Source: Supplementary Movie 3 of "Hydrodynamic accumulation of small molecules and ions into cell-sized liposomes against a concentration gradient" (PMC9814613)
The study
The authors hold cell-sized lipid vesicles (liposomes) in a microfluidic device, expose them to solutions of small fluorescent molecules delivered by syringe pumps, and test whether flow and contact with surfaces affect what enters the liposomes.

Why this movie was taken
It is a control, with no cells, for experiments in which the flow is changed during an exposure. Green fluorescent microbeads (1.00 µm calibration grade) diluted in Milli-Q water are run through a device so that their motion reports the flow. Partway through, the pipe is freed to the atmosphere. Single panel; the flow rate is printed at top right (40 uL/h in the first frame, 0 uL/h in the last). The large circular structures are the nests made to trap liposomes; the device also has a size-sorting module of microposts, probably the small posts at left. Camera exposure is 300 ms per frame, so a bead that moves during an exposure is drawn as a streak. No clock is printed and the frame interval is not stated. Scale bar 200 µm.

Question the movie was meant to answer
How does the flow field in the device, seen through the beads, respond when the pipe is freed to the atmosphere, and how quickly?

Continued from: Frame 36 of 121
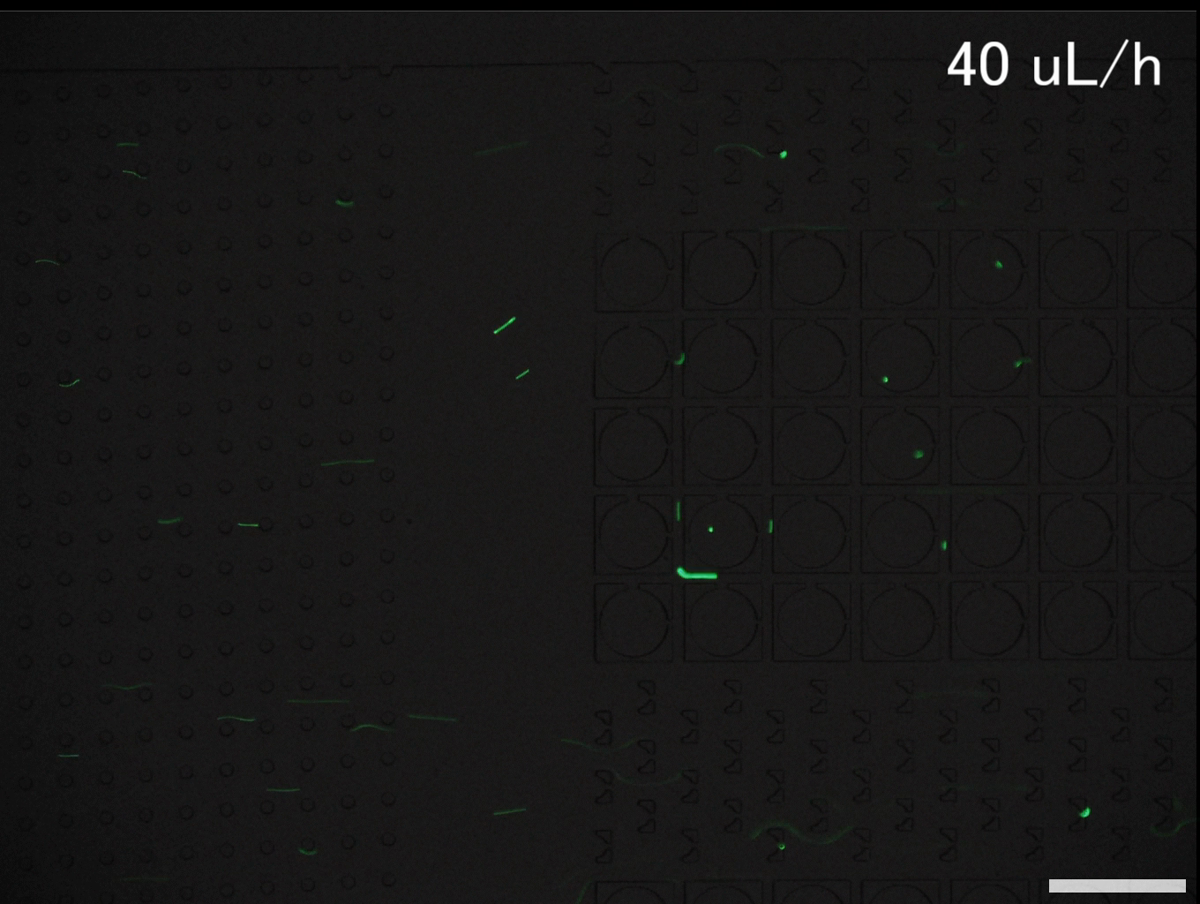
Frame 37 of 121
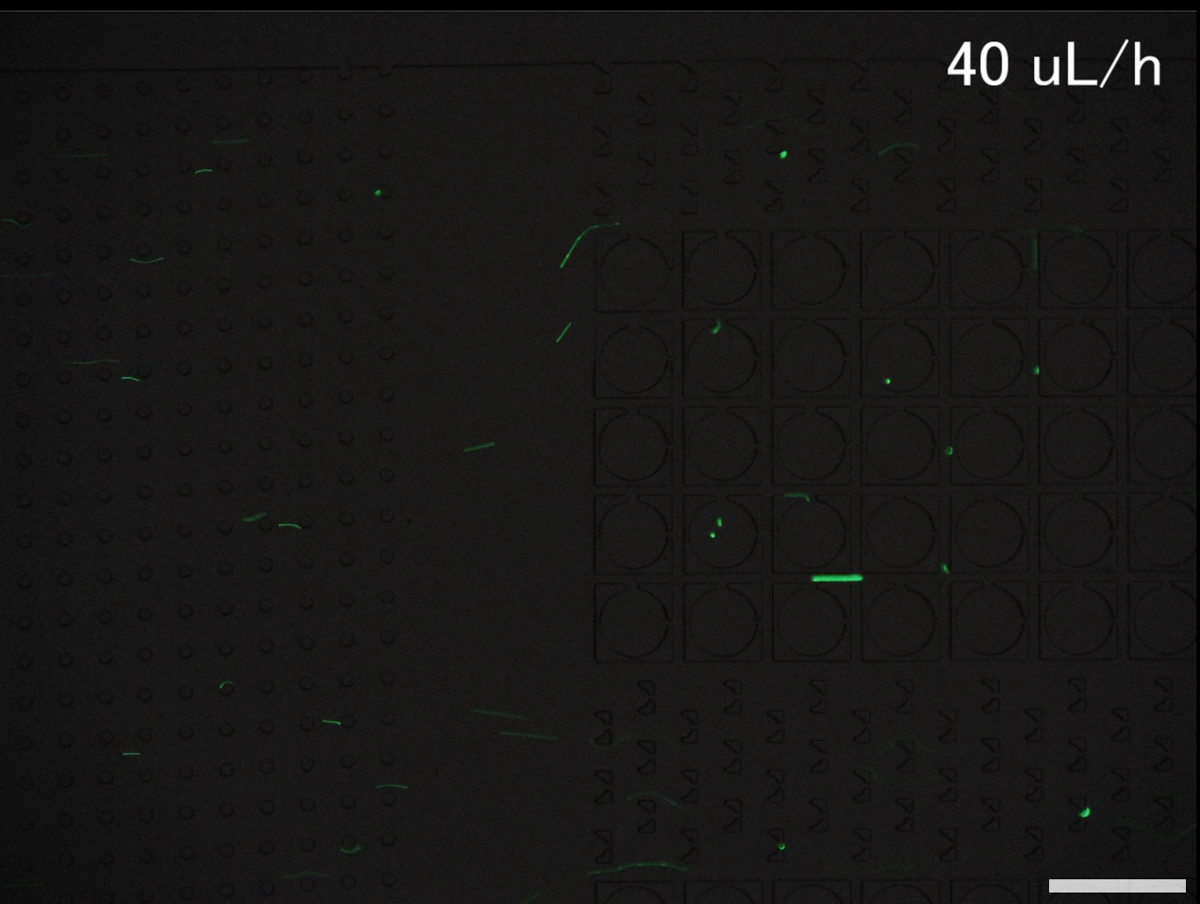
The pump still drives the flow, and both branches of the nest outlet can now be followed. In the fourth row, two beads that were climbing from outlets reach the next nests: one is already inside the second, the other bends into the third's mouth. The very bright particle, which took the lower branch, runs straight along the lane past the mouths of the fifth row's second and third nests. So joining a lane does not guarantee entry; probably only water close to a mouth is drawn in. A liposome's capture would likewise depend on its streamline. Farther along the fourth row, another bead takes a downward branch.

Within the second nest, the slow companion moved only about 9 µm, so its sheltered zone persists. Ahead of the block, one bead swings around the top front corner, its streak lengthening from about 37 to 115 µm as diverted water speeds up. The bright particle advanced about three streak lengths, as expected for a step of about 1.0 s at steady flow. No release response is visible.

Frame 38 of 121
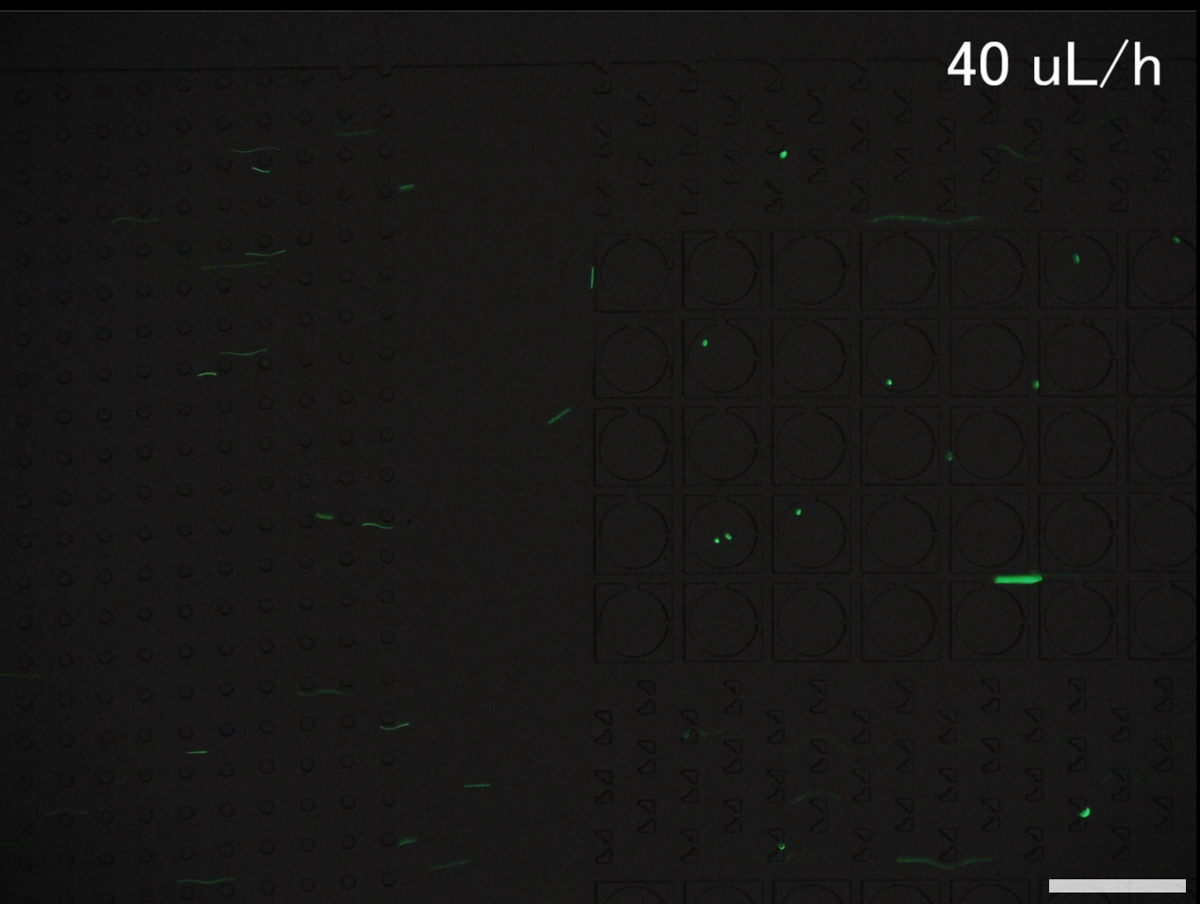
The pump still drives the flow, and the nests keep acting as slow side chambers beside fast lanes. Beads caught at two mouths, of the second nest in the second row and the third nest in the fourth, are now inside as dots, so entering water slows at once as the passage widens. The very bright particle passed two more mouths of the fifth row without turning in, its streak steady near 70 µm, supporting the idea that streamline decides capture.

In the third- and second-row outlets, two beads just below the slits crept down only about 7 and 19 µm. They are probably near the stagnation point where the outflow hits the next nest's wall and splits, though partial sticking could also slow them.

In the fourth-row second nest, the newer bead moved about 25 µm and its companion about 10 µm. Several free beads advanced about 3.3 streak lengths, again a step of about 1.0 s at unchanged speed. No release response is visible.

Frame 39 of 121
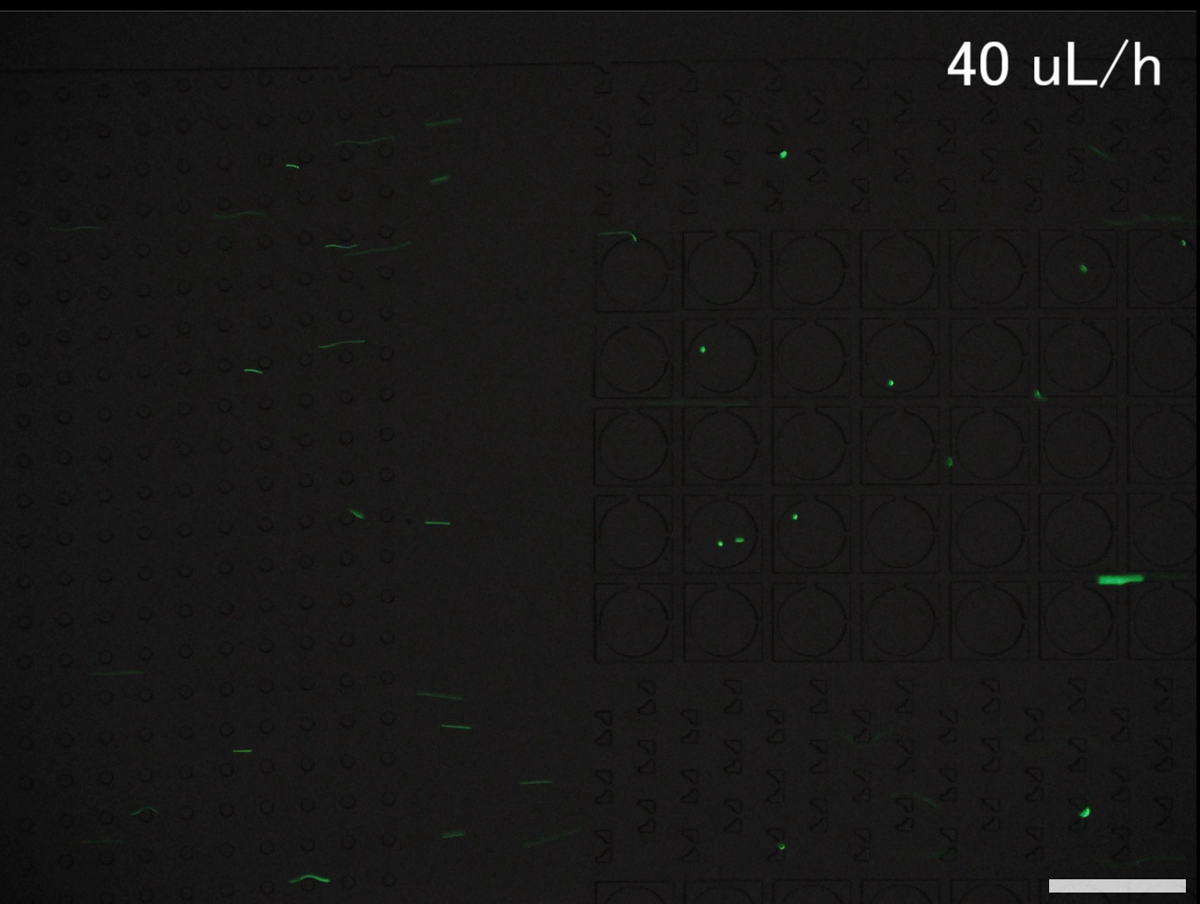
The pump still drives the flow, and a new capture supports the idea that streamline decides entry. The bead climbing the first row's front wall has probably become the hooked streak that rounds the corner, follows the wall and turns down into the first mouth. By contrast, the very bright particle passes another fifth-row mouth with its streak still near 70 µm. Water closest to the wall is probably the layer a nest skims off, so liposomes travelling there would be captured first.

In the second-row outlet, the slow bead moved about 14 µm and its streak now bends into the lane, as expected when leaving a stagnation point; sticking is unlikely. The third-row one crept only 7 µm. In the fourth-row second nest, the leading bead is speeding up toward the slit while its companion moved about 6 µm.

Free beads advanced only about 2.1 streak lengths, roughly 0.65 s, with unchanged streaks: the frame spacing is uneven, and there is no release response.

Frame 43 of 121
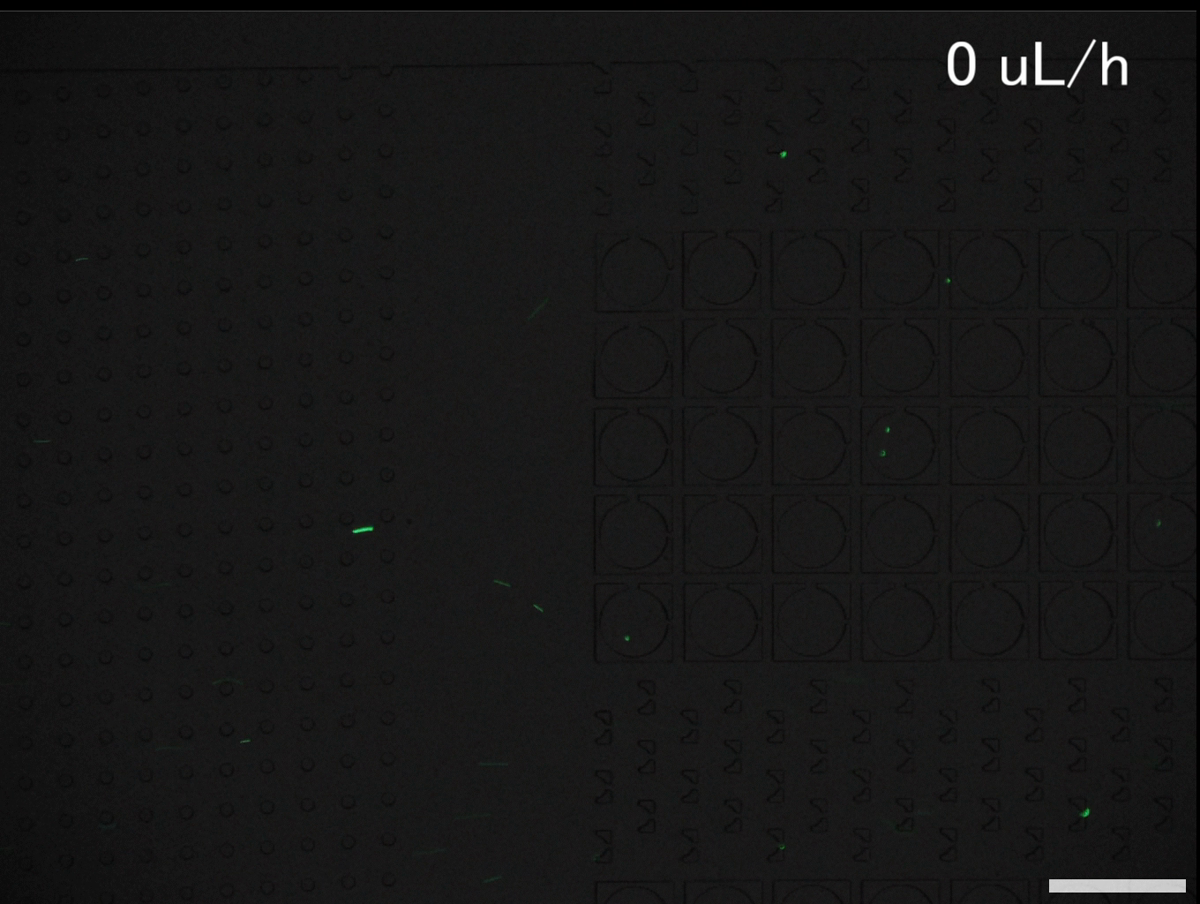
With the label now at 0 µL/h, water is still moving through the device. Beads in the open gap draw streaks of roughly 15–45 µm (about 50–150 µm/s) and still fan around the nest block. These look short against the earlier range, but the beads are dimmer in this frame, so faint fast ones may be missed and a real slowing cannot be read from it. Stored pressure in tubing or device walls is a probable driver, with a remaining height difference another; this one frame shows neither flow direction nor decay.

Until the change, exchange was normal: the leading bead in the fourth-row second nest left by its slit and turned down, and the bead entering the first-row front nest slowed to a dot. Then, in the same single step that switched the label, every slow nest bead was replaced by others in different nests, though some had been moving only a few micrometres per frame, while beads adhered to the angular posts stayed put. The recording was therefore probably cut here, for an unknown time, so the response cannot be timed across this step. Nor can I tell whether the pipe is already open. Stopping the pump alone may not give liposomes still solution.

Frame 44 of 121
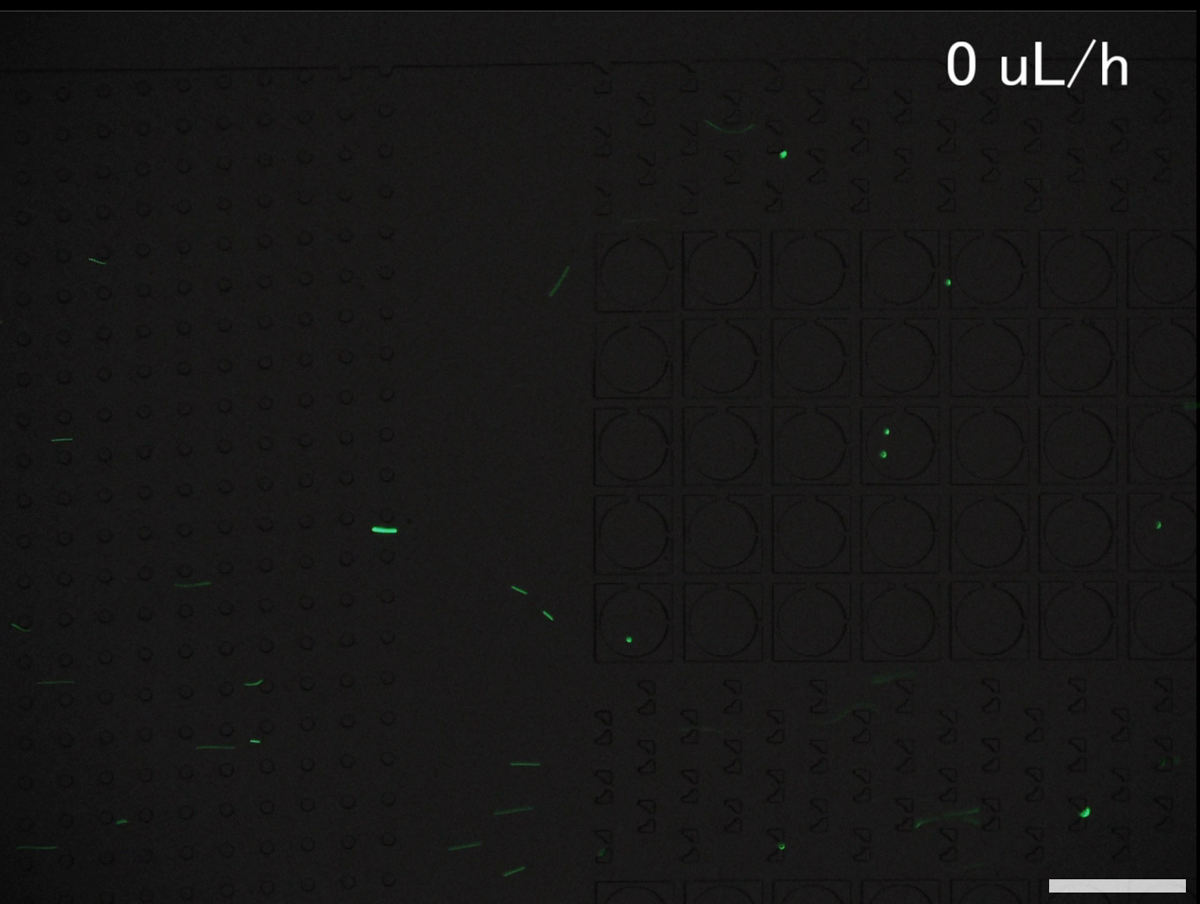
The water is still flowing from the posts toward the nests, in the same direction as under pumping, although the pump reads 0 µL/h. The brightest bead passes the last column of posts, and five others in the gap and among the posts step downstream. Gap streaks span about 20–50 µm (roughly 65–170 µm/s) and fast paths between angular posts reach about 70–90 µm, so the flow is within its earlier range and not clearly weaker. Diverging steps around the nest block show that its resistance still splits the flow. Stored pressure or a height difference remains the probable driver.

Each tracked bead advanced only about one streak length, so this step lasted about 0.3 s, much shorter than earlier steps. That is too short to judge decay. The bead in the bottom-row front nest crept about 4 µm and other nest beads moved less, while adhered beads stayed put. Nest liposomes would thus still see slow flow. No release response is visible.

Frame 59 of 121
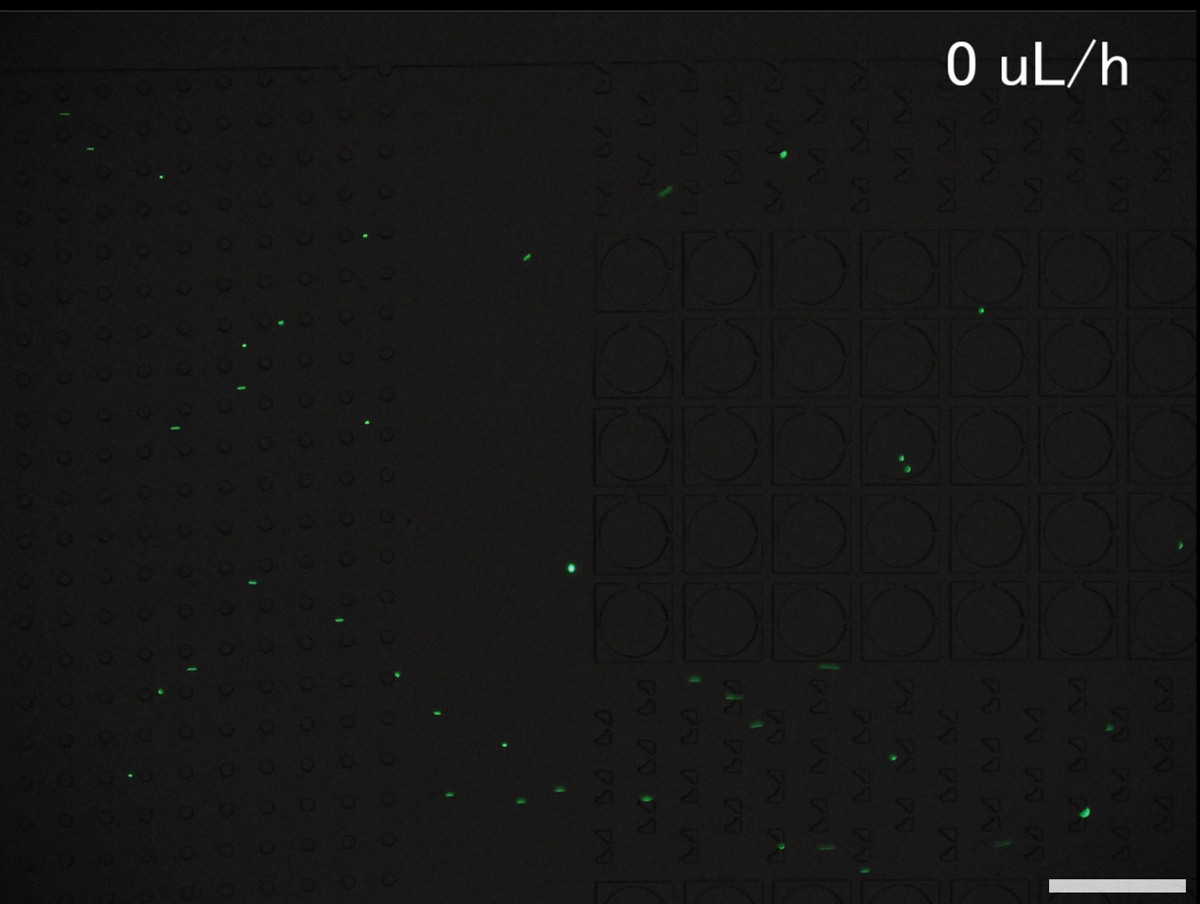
The flow is now dying away without reversing. Bead streaks shorten together among the posts, in the gap and around the nests, and the fall starts at once: by frame 47 tracked beads draw only a little over half their frame-44 streak. Typical gap speed falls about fivefold over the interval, from roughly 140 to 30 µm/s. One bead crossing the gap advanced about 38 µm per frame at first and 12 µm per frame by the end; the brightest bead slowed more, but it was also approaching the block's stagnation zone.

The gradual decline suggests that pressure stored in tubing, soft walls or trapped air is draining through the device; a constant height difference alone would sustain flow. With frames mostly 1.0 or 0.7 s apart, the interval lasts about 14 s. The speed fell by about a third every four frames late on, a relaxation of about 9 s. The cut hides the start of the decay, and whether the pipe's release caused it is unproven.

Nests still exchange water: the bottom-row front bead reached its slit and left, and a third-row pair drifted about 40 µm. Liposomes there would not yet be in still solution.

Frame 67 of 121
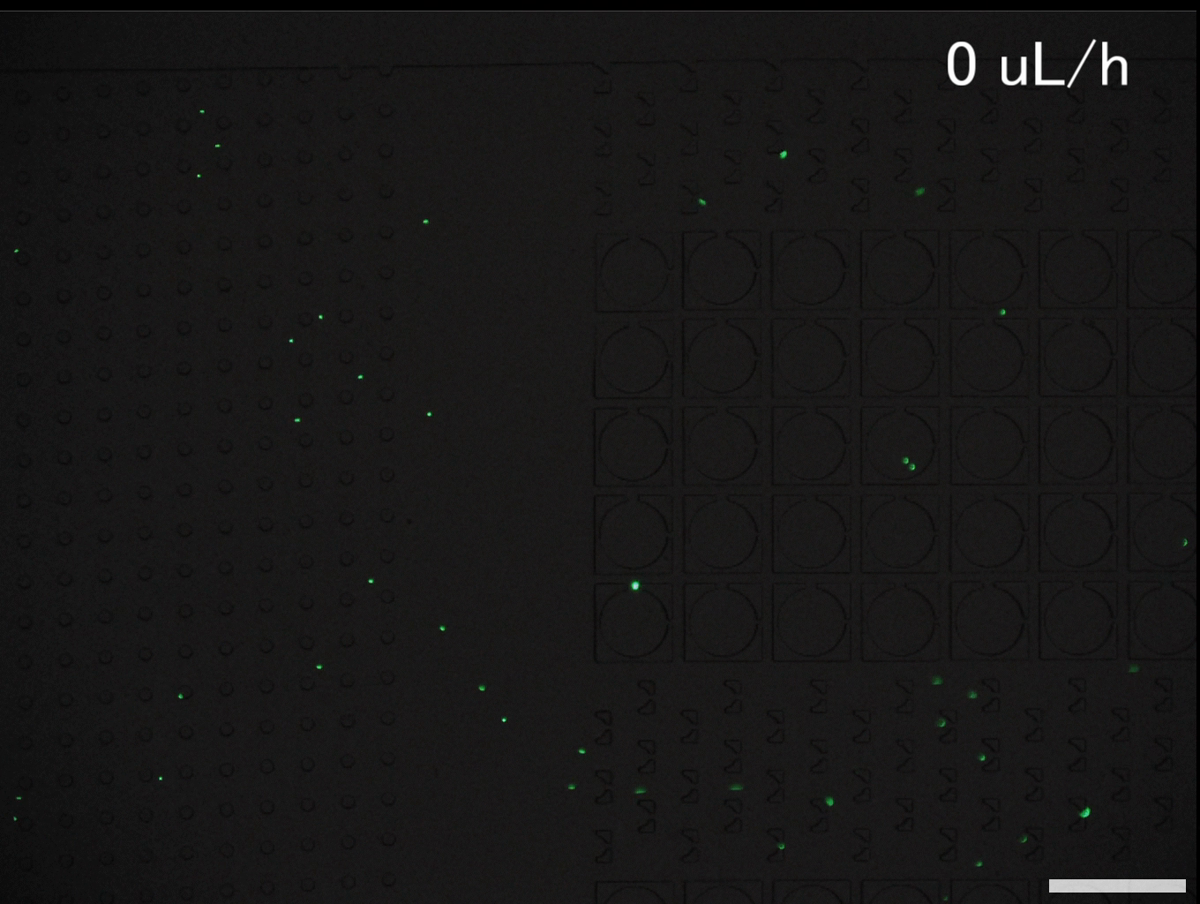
The stored flow keeps draining away, still forward, and has not stopped. Beads among the posts and in the gap together advanced about two-thirds as far in the last four frames as in the first four, and most streaks have shrunk to near-dots, with short streaks persisting between some angular posts. This is the same loss per frame as before, a relaxation of about 10 frames, or roughly 9 s. A roughly exponential fade fits compliant tubing or walls emptying through the device's resistance; it does not identify what started it.

Local geometry still sets speed. The brightest bead crawled at the block's front, then entered the lane between the bottom two rows, covering about 50 µm in two frames, and turned into the bottom-row front nest's mouth. Capture therefore works even in weak residual flow. The third-row pair moved only about 5–8 µm, so liposomes in such sheltered spots would now be nearly, but not fully, in still solution.

